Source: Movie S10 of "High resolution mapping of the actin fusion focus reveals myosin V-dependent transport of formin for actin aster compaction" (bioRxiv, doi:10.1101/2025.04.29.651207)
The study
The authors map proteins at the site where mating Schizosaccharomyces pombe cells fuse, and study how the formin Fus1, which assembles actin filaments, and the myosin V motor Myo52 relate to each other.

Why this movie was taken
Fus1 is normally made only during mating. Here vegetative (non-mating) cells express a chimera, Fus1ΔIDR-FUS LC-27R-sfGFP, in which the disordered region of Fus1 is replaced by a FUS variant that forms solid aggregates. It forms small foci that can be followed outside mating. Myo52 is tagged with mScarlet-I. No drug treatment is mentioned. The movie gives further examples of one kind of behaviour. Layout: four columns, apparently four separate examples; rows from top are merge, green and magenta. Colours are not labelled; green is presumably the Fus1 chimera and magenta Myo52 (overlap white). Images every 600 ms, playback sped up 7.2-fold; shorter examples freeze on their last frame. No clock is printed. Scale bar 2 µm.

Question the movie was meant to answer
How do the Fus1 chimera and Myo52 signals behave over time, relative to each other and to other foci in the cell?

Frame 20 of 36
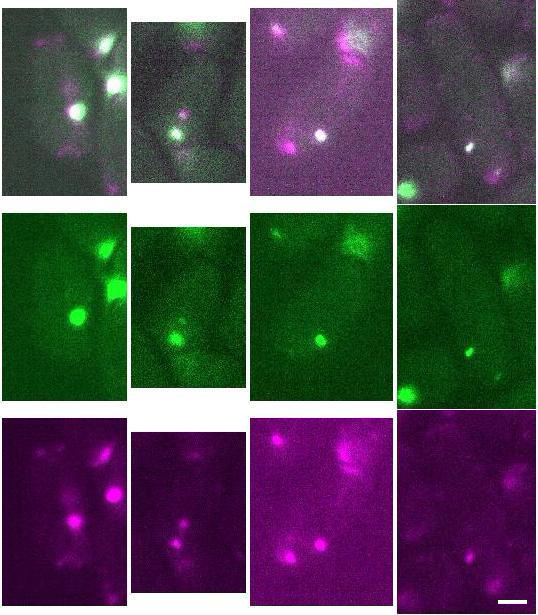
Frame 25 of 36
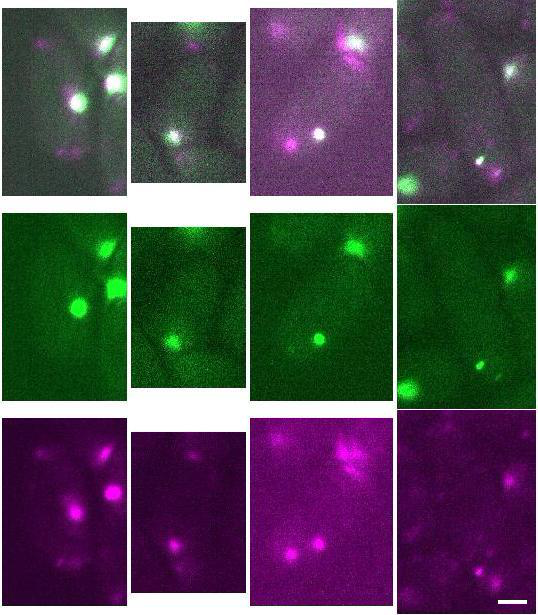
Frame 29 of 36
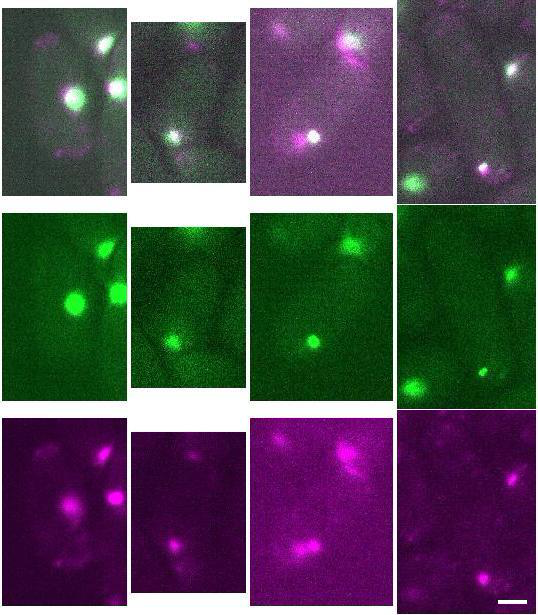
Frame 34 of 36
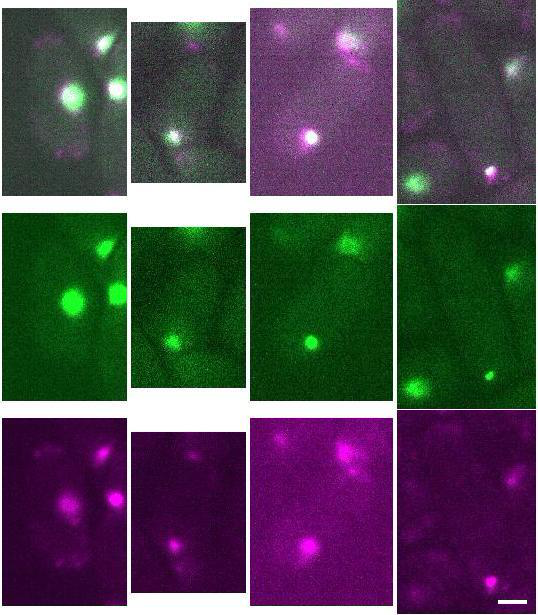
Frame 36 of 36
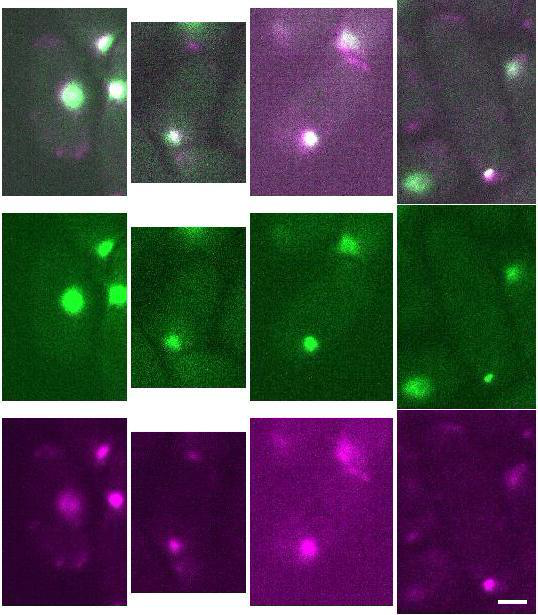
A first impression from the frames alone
Motor moves first, formin cluster follows: Myo52 passes between two foci before they join. Seen: Myo52 on the partner goes from a tight spot to a spread, multi-lobed cloud while the partner's chimera dot stays small. By about frames 27-29 most Myo52 sits on the brighter focus, with the chimera dots still about 1.4 µm apart; the chimera dot joins 2-3 s later. Established: myosin V walks toward barbed ends, which formins hold. Inference: motors or motor-bearing vesicles leave one formin cluster and run along filaments ending at the other, so foci may compete for a shared motor pool and the stronger filament nucleator wins. This differs from simple joining of two intact motor-formin particles. Myo52 movement in depth near the partner is the main alternative.

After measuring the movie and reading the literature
Motor protein changes clusters before the clusters merge
In one of four measured encounters between clusters of an actin-building protein in yeast, much of the motor protein around the faint cluster appeared to shift to the bright one within about a second, and the faint cluster joined about three seconds later.

What cannot be tested here comes first: single-plane, clipped video without an actin or vesicle channel cannot show that the same Myo52 molecules crossed, on what track, or with what cargo. The motor-first sequence appears in one of four measured encounters.

Fus1 is a formin that builds actin filaments, and Myo52 is a myosin V that walks on them. In vegetative cells carrying an aggregating Fus1 chimera, foci bearing both sometimes converge. In the fourth example the bright focus came within 1.2 µm of the faint one by frame 26. Over the next two frames (1.2 s) Myo52 on the bright focus rose from 9.9k to 17.7k units and at the faint one fell from 11.1k to 4.7k, with little change in chimera on either. The faint chimera dot stayed visible until frames 32-33, about 3 s later.

I tested defocus. The faint focus's loss persists in wide apertures, and Myo52 on the uncontaminated side of the bright focus doubles and broadens. That favours relocation over blur. Other measurements go the other way: pair Myo52 rises about 11% across the step and 30% from frame 25 to 30, so only about 70% of the gain is matched by loss. A neighbouring focus also brightens in Myo52 at frames 25-27. The faint dot's chimera contrast had already halved before the switch. Clipping weakens the bright focus's chimera control. Some contribution from depth is therefore likely.

In three other encounters the share of Myo52 on the bright focus stayed flat on approach: 0.54-0.59 in Movie S9, 0.59-0.61 in column 2 and 0.46-0.51 in column 3. The behaviour is thus not the rule. Movies S7-S8 do show Myo52 leaving chimera dots in three of three examples, annotated by the authors.

My reading is that a loosely held Myo52 pool moved to the bright focus and the chimera dot joined afterwards, about 60% likely for this event. The pool may have been ordinary cell-end Myo52 beside the dot; Figure S4 shows such pools without the chimera. 'The stronger nucleator wins' is unsupported: the faint focus initially had far more Myo52 per chimera, and in S7 Myo52 leaves a bright focus.

The preprint reports Myo52 continuing without Fus1 and converging foci as separate observations. I found the combined sequence neither there nor in the passages read of the group's earlier papers. What remains new is one encounter that joins two known behaviours; it needs z-stacks, photoconversion and many encounters.

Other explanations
(a) Depth: part of B's Myo52 left the plane and part of A's gain came from depth. About 20% as the whole cause; likely a contributor, since about 30% of A's gain is unmatched and a neighbouring focus changes at the same time. Against: wide-aperture loss at B, A broadens rather than sharpens, no matching chimera step.
(b) B's Myo52 was a separate cell-end or vesicle pool lying beside the chimera dot, which moved to A while the dot joined independently. About 40%; it overlaps the best explanation and cannot be separated from it here. For: 0.2-0.4 µm offset in most of frames 18-26, residual Myo52 at the tip, and cell-end Myo52 in vegetative cells without the chimera in Figure S4.
(c) Two intact particles joining: under 5% here; fits S9 and column 2.
(d) Channel timing or registration: rejected; exposures are 25 and 80 ms, A's channel offset is at most 0.19 µm, the lag is several frames.
(e) Bleaching or display scaling: rejected, since A rises as B falls in the same frames.

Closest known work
Nearest: source preprint 10.1101/2025.04.29.651207 (opened). Same cells; reports Myo52 leaving a Fus1 dot and focus convergence as separate behaviours. Left as new: the two in sequence in one encounter, with Myo52 share measured.
PMC9671092 (opened, targeted passages): Fus1 in interphase makes a focus that recruits Myo52 plus clusters that do not; latrunculin A displaces Myo52 but not the focus. Same: unequal, actin-dependent Myo52. Differs: no switch between foci in the passages read.
PMC5409535 (opened, targeted passages): unstable Myo52 dots resolve into one focus in mating; several stable dots in rng8/rng9 mutants. Same: coalescence. Differs: mating cells; no motor-before-formin sequence in the passages read.
PMC5614989 and PMC4377546 (search abstracts only): formin nodes pulled by myosin II; myosin V/VI sorting on actin. Analogies only.

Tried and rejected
Faint chimera dot as noise: rejected by peak-picked and mirror controls. Pure defocus: disfavoured by the wide-aperture and far-side tests, not excluded. Strict conservation of Myo52: came out against; the pair total rises about 11% from frame 26 to 28 and 30% from 25 to 30, so my earlier 'near-conserved' is withdrawn. Generality: came out against, 3 of 4 encounters show a flat share. Two-Gaussian fits for B: unreliable in green from frame 24 and broad in red from 28, so apertures are used. Literature searches found nothing closer, in a limited index.

